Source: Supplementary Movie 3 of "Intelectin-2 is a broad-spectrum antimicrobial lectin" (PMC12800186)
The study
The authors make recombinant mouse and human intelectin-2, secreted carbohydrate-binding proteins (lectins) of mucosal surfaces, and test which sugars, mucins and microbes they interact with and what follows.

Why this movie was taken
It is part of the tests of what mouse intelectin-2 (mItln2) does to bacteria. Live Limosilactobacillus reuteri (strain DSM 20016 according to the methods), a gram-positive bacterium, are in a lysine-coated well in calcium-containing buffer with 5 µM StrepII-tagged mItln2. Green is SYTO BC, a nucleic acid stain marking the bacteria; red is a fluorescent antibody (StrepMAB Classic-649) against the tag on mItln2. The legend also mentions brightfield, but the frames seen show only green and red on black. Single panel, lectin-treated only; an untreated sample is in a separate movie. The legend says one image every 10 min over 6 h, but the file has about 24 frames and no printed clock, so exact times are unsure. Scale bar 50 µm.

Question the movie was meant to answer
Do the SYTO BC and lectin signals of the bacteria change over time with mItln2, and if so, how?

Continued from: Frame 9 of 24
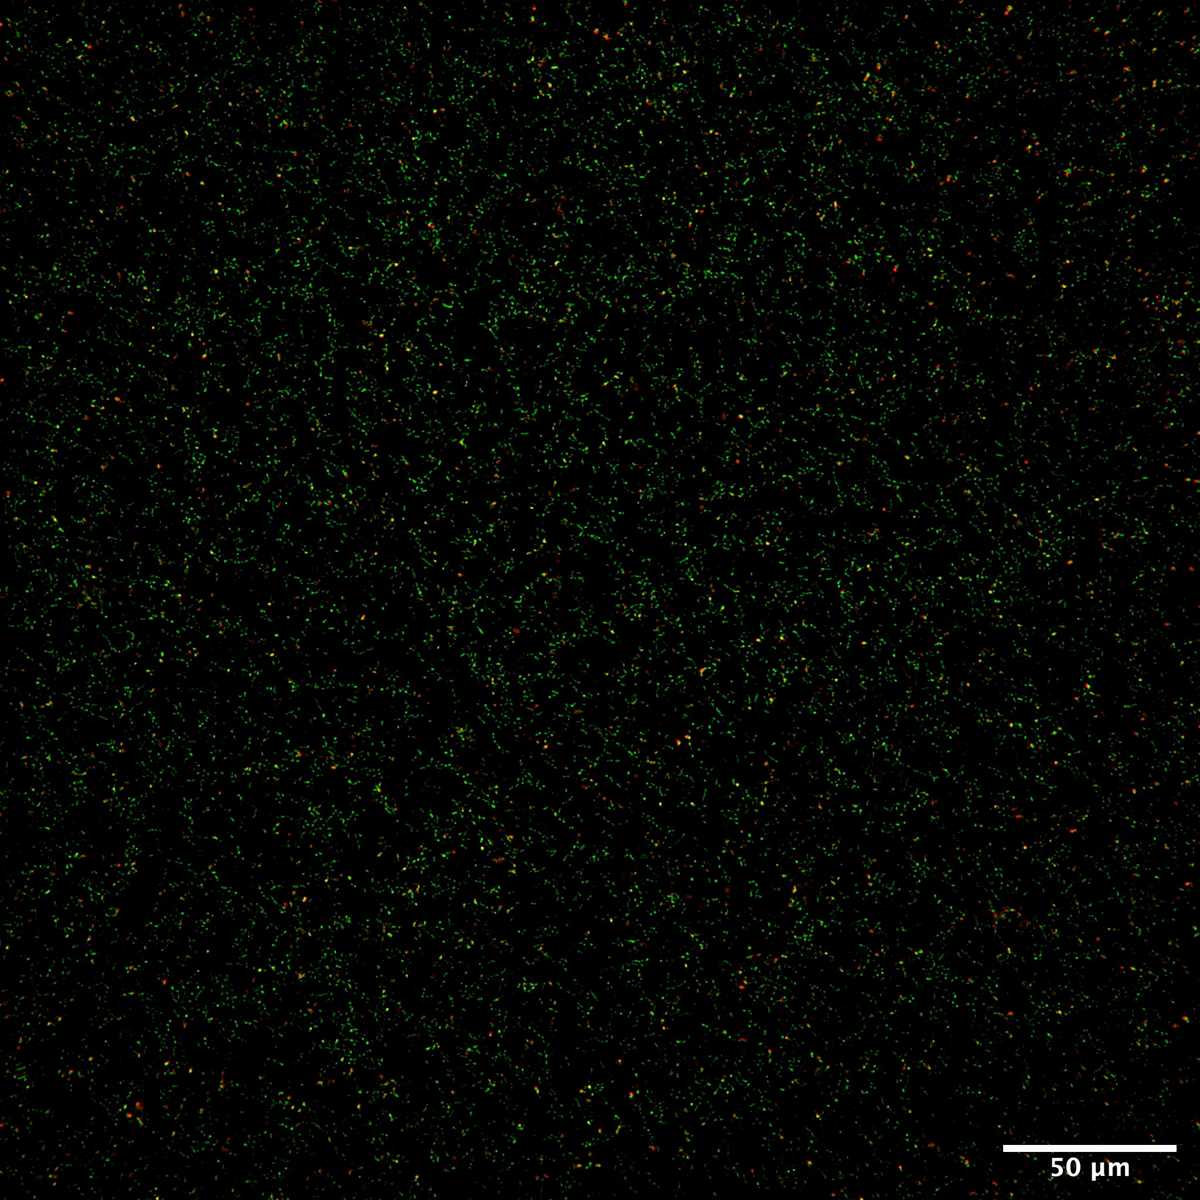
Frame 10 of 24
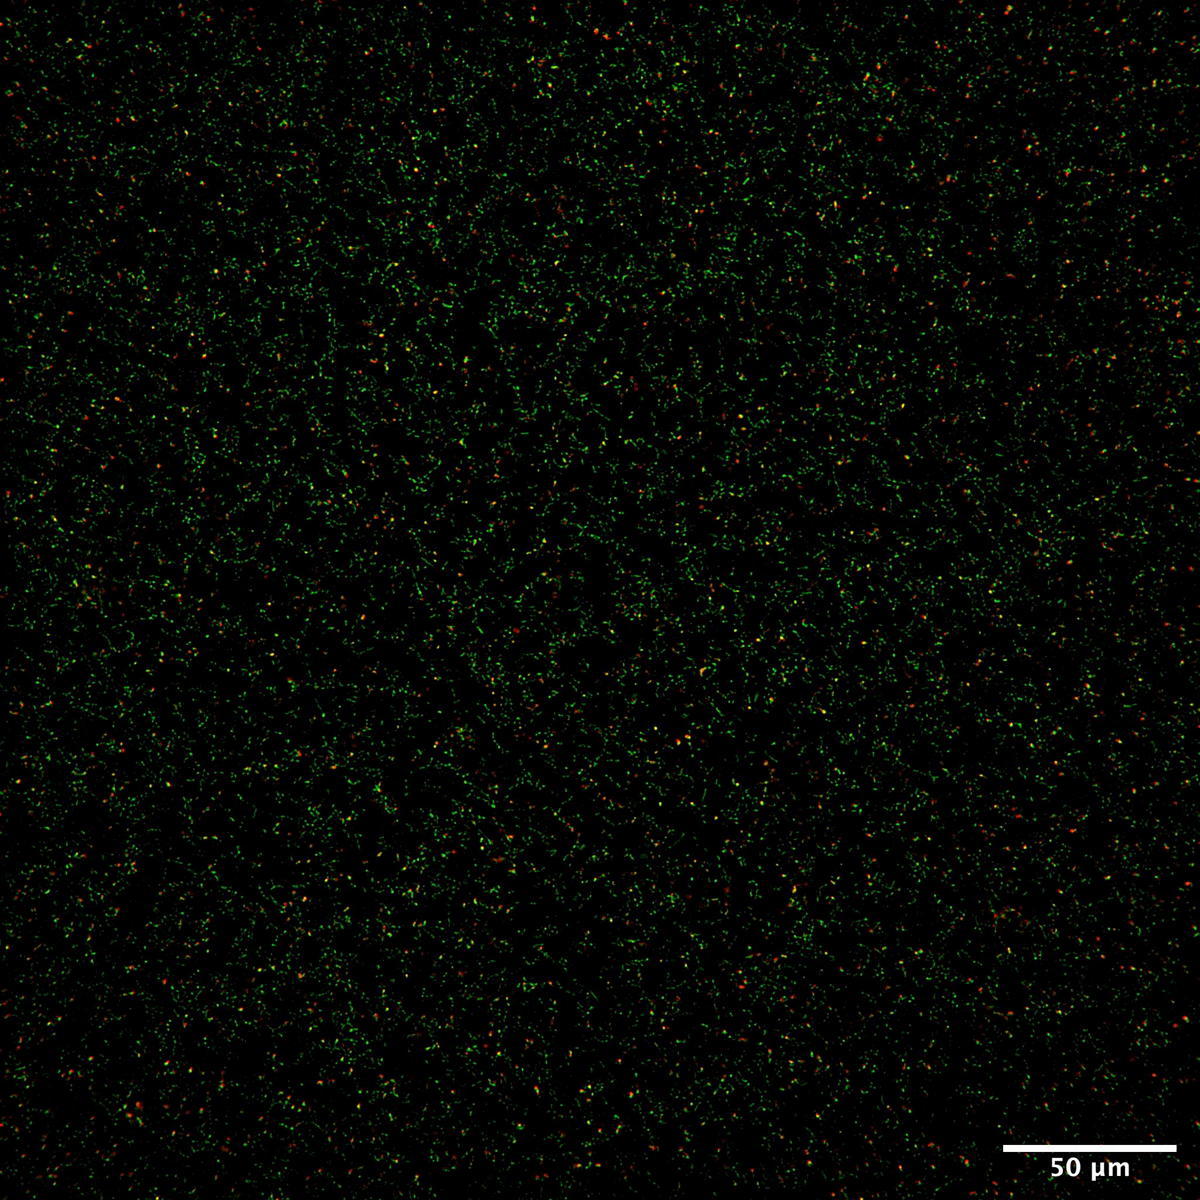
MItln2 keeps accumulating on the *L. reuteri* layer: tag-antibody spots rise by about a third, and nearly all of those from the previous frame persist. Most of the gain is faint spots becoming stronger, as expected if lectin goes on collecting at sites it already occupies, although slow antibody labelling of lectin already in place could contribute. The rest are wholly new spots. About three quarters of these stand where there was no SYTO BC a frame earlier, yet nearly all now contain it, so they are more likely lectin-coated bacteria settling from the fluid than resident rods becoming coated.

Nucleic acid staining stays nearly steady in the original rods, so the two signals are no longer shifting in opposite directions and focus is a weaker explanation for the lectin rise. Lectin remains on separate bodies among unlabelled neighbours, so uptake differs from cell to cell, probably with glycan exposure or wall condition. The marked bodies keep their SYTO BC and their positions within this step. If mItln2 is damaging walls or membranes, nucleic acid loss must lag behind binding.

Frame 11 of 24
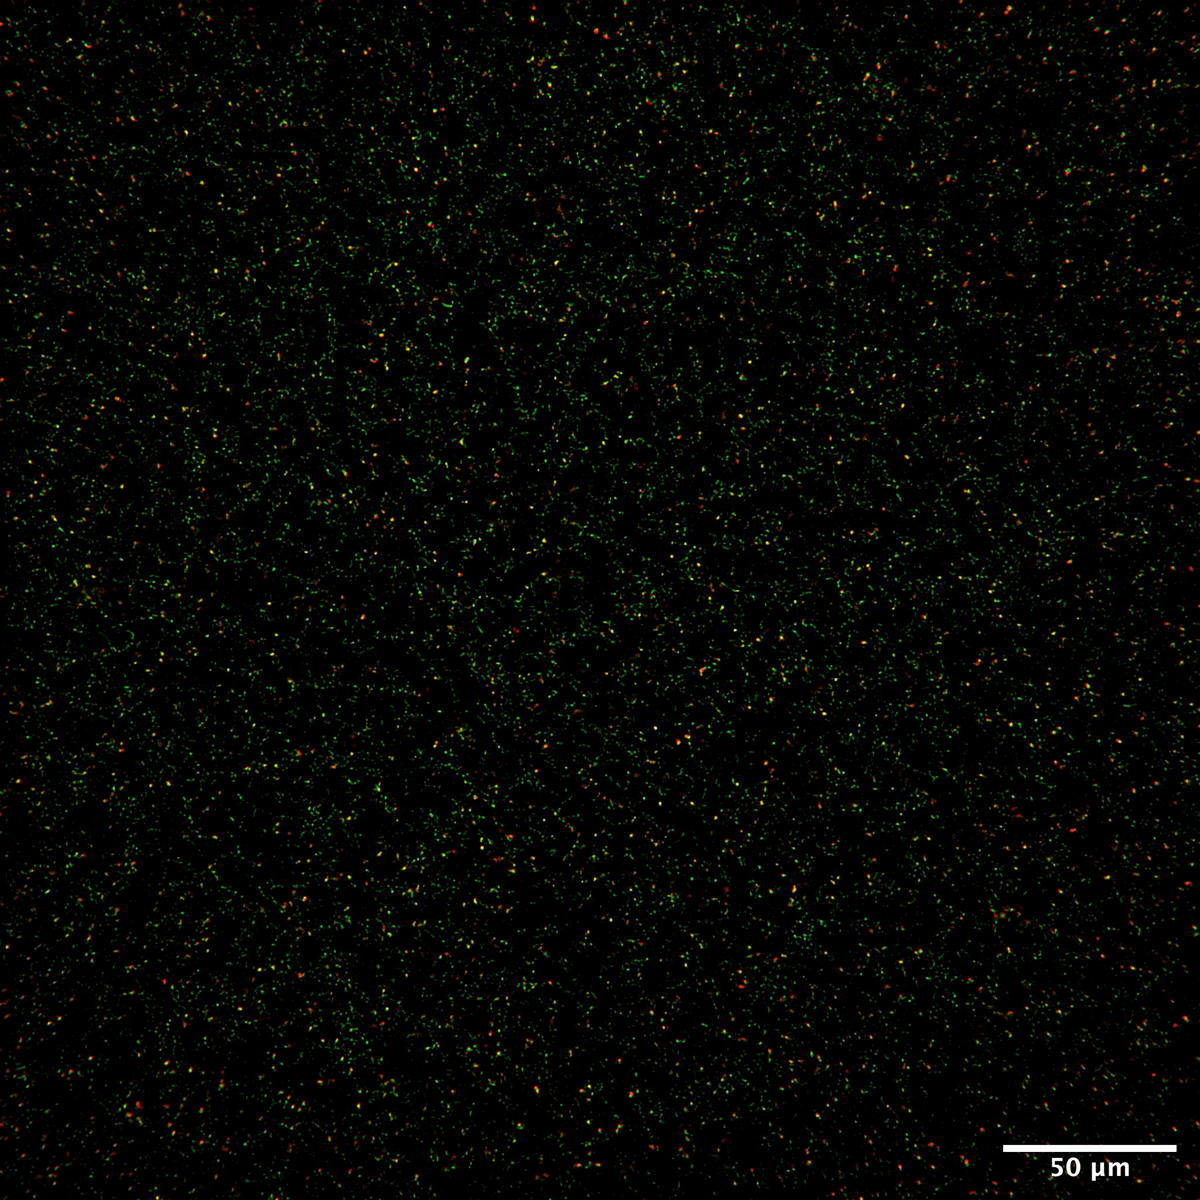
MItln2 continues to build up, now for a third frame in a row, while nucleic acid signal falls by about a fifth in the lectin-negative *L. reuteri*. Most of the lectin gain is tag antibody strengthening on spots that were faint before, with a smaller number of new spots, about half of them where no stained cell stood. Earlier spots stay in place, as expected if multivalent lectin is held on surface glycans.

The SYTO BC loss again falls mainly on cells without detectable lectin, while lectin-bearing cells dim only slightly and remain among the best stained. Perhaps those cells had compromised envelopes that admit more dye and also expose more glycans, making lectin a marker of damage as much as its cause. Leakage from cells carrying undetectably little lectin is possible, but focus drift or bleaching is at least as likely, and brightfield of part of this field does sharpen slightly at the same time. Cells neither detach en masse nor gather, so lysis remains unproven.

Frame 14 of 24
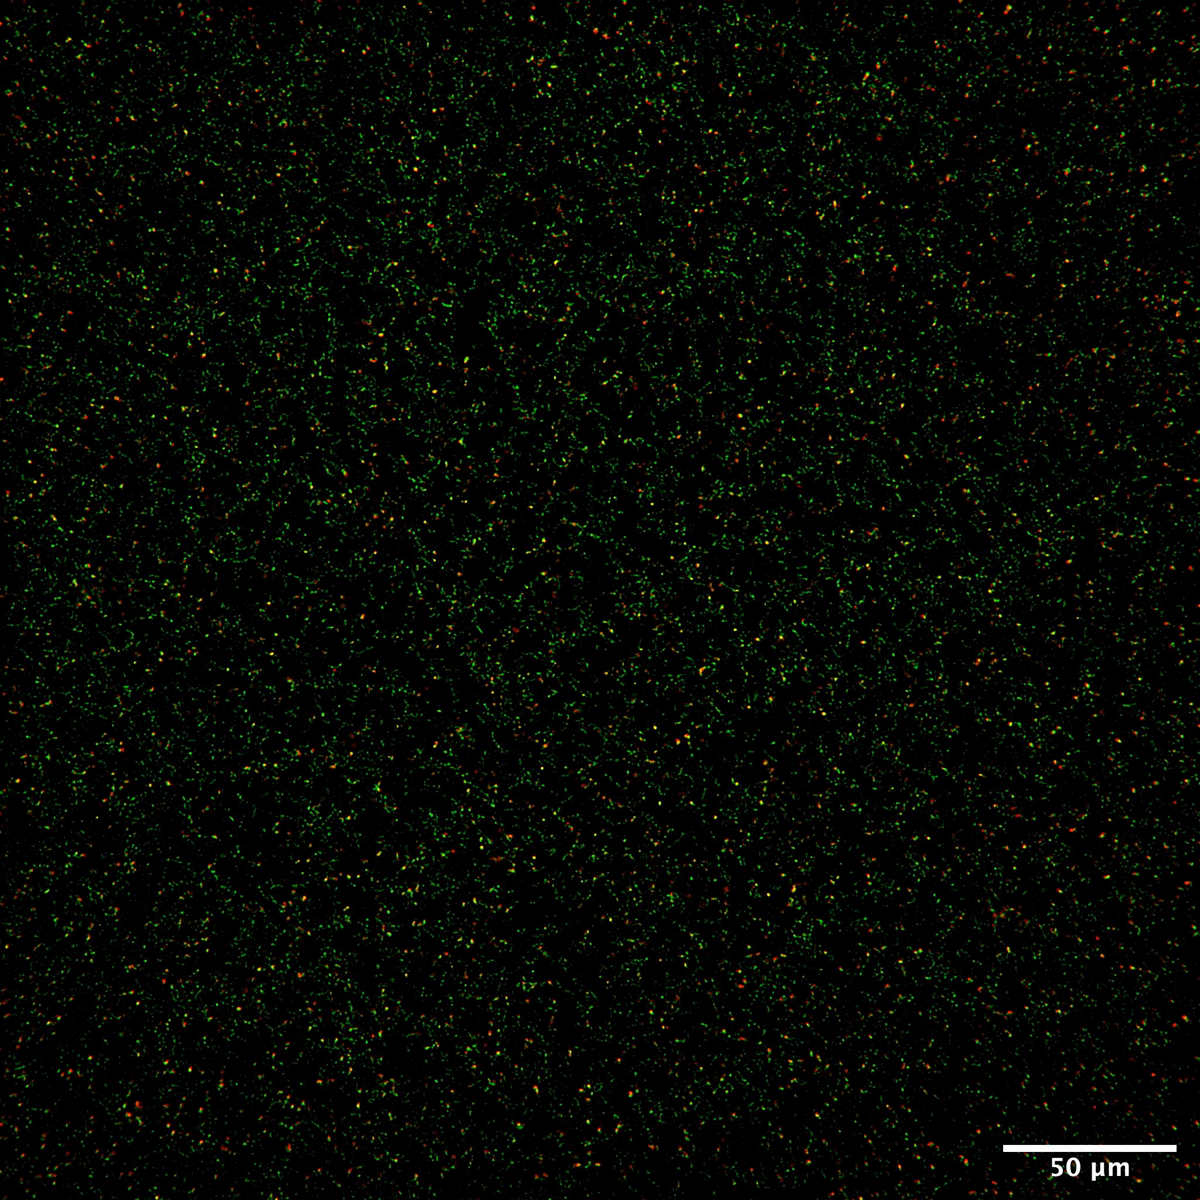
The *L. reuteri* population keeps its nucleic acid, and the spread of mItln2 has slowed sharply. SYTO BC in lectin-negative cells wavers, dips a little further and then recovers within one frame step to its frame 10 level, with the same rods and files reappearing in place. Nucleic acid that had leaked out of a lysed cell could not return like this, so the loss I described at frame 11 was probably focus rather than leakage from cells carrying undetectably little lectin.

The lectin-bearing minority is largely the same set of sites. Their number grows by only about a tenth over three frame steps, nearly all of it faint spots strengthening, and tag antibody stays level when SYTO BC recovers. Its persistence through these swings supports lasting, multivalent attachment. The slowing could mean that the accessible glycans at these sites are nearly filled, or that few lectin-coated bodies are left to settle. Many marked cells still hold SYTO BC several frames after becoming positive, so binding alone has not emptied them.

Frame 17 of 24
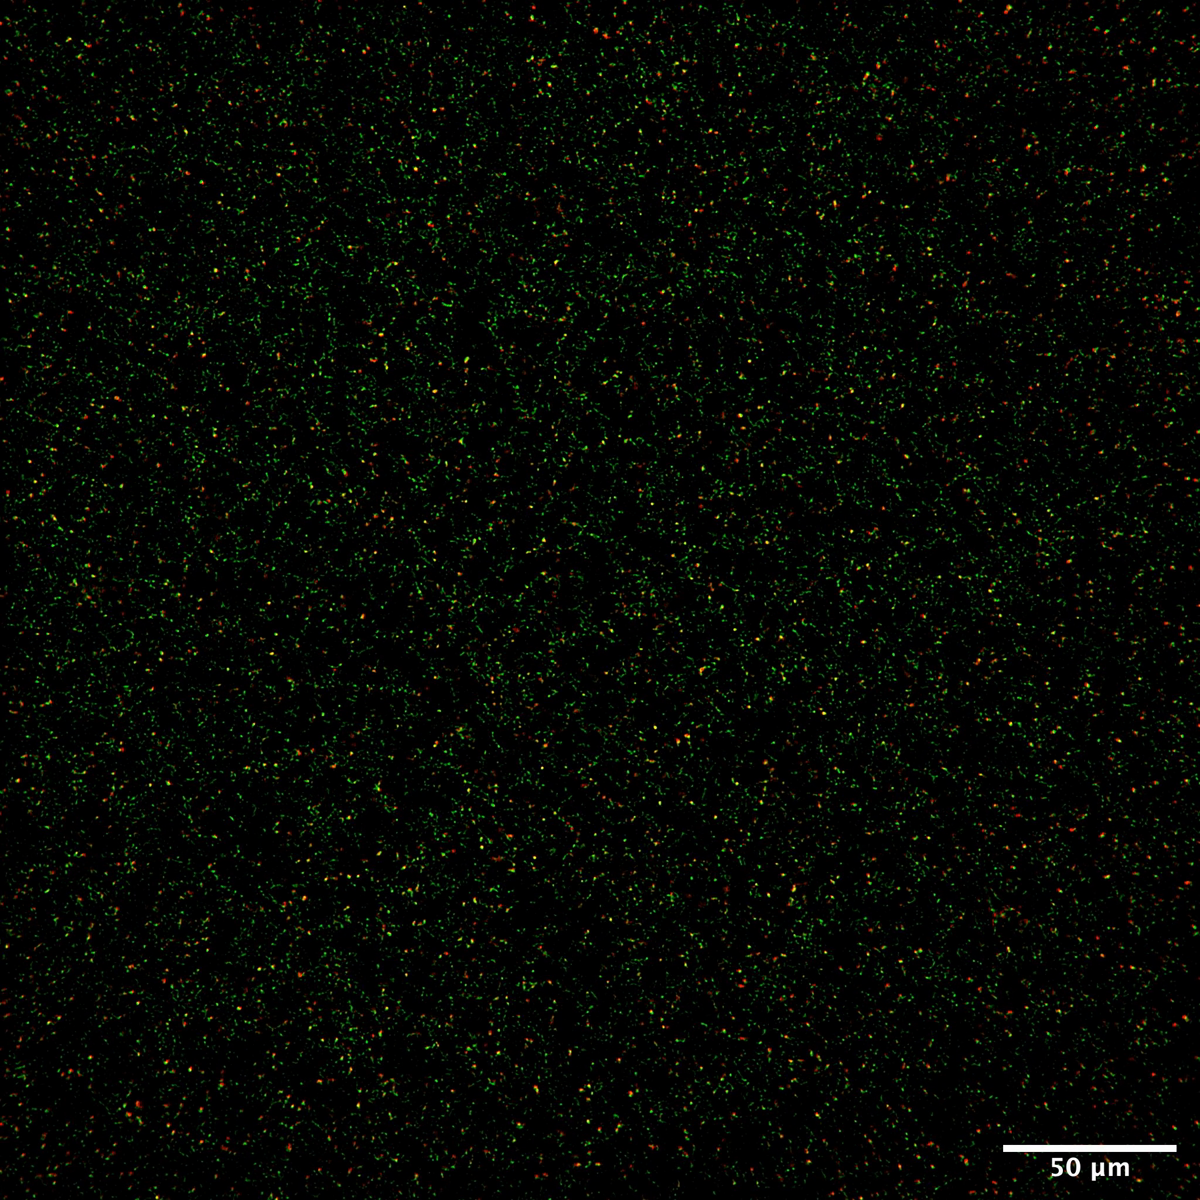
The *L. reuteri* population has nearly settled: mItln2 stays on largely the same minority of sites, and no new wave of binding or settling follows the slowdown. Tag antibody rises by less than a tenth over three frame steps, almost all of it faint spots strengthening, consistent with most of the accessible glycans at these sites already being occupied. The many rods still without detectable lectin probably display few suitable sugars, or keep them buried in the wall, although depletion of free lectin or antibody, or of coated cells still in suspension, would also flatten the rise.

SYTO BC slips by about a tenth, mainly in lectin-negative cells, and then regains nearly all of it by the end of the interval. Slow leakage or bleaching should not reverse, so a small focus drift is the likelier cause. Lectin-bearing cells keep their nucleic acid stain, and recognisable rods and files stay in place, so prolonged binding has still not produced clear lysis or gathering of these anchored cells. Retained stain does not show that they remain viable.

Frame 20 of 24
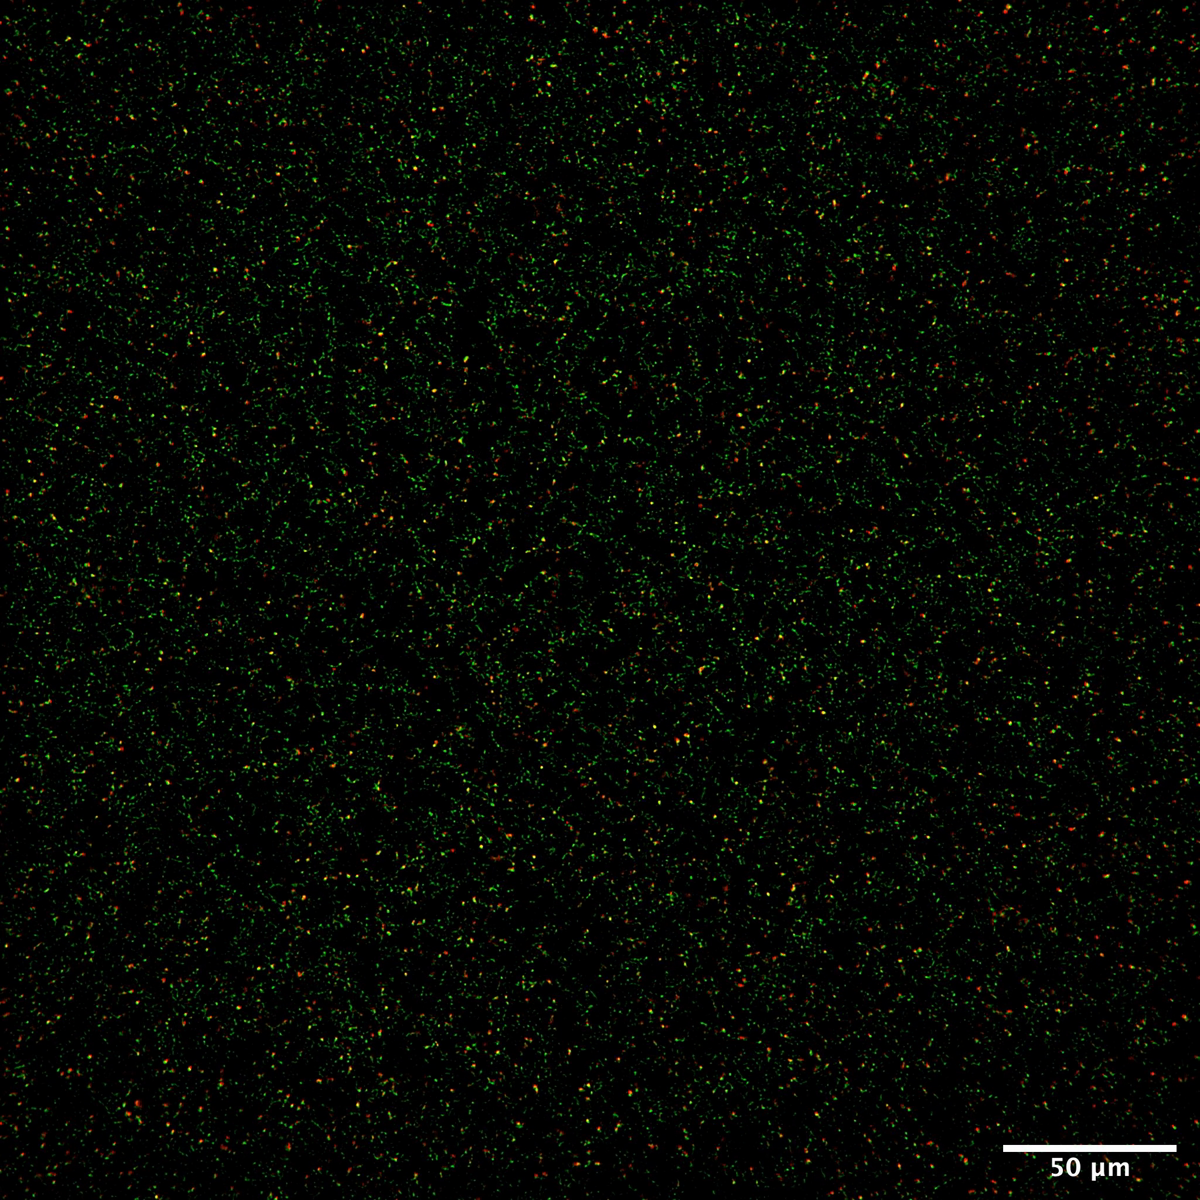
The *L. reuteri* population holds steady: mItln2 stays on largely the same scattered minority, and the other rods keep their nucleic acid without gaining detectable lectin. Tag antibody and SYTO BC vary only slightly from cell to cell, and recognisable rods and files remain in place, so neither a new wave of binding nor progressive lysis appears. The longer plateau fits filled accessible glycans or depleted free lectin or antibody, but cannot separate them.

Lectin-marked sites are not all alike. Many still combine tag antibody with strong SYTO BC, while others show lectin with little nucleic acid signal, and this mixture hardly changes. The lectin-dominant sites could be bacteria that have already lost their contents, or protein deposits without a cell. My earlier emphasis on well-stained lectin-bearing cells gave these too little weight: they leave room for damage in a subset, though no clear emptying happens here.

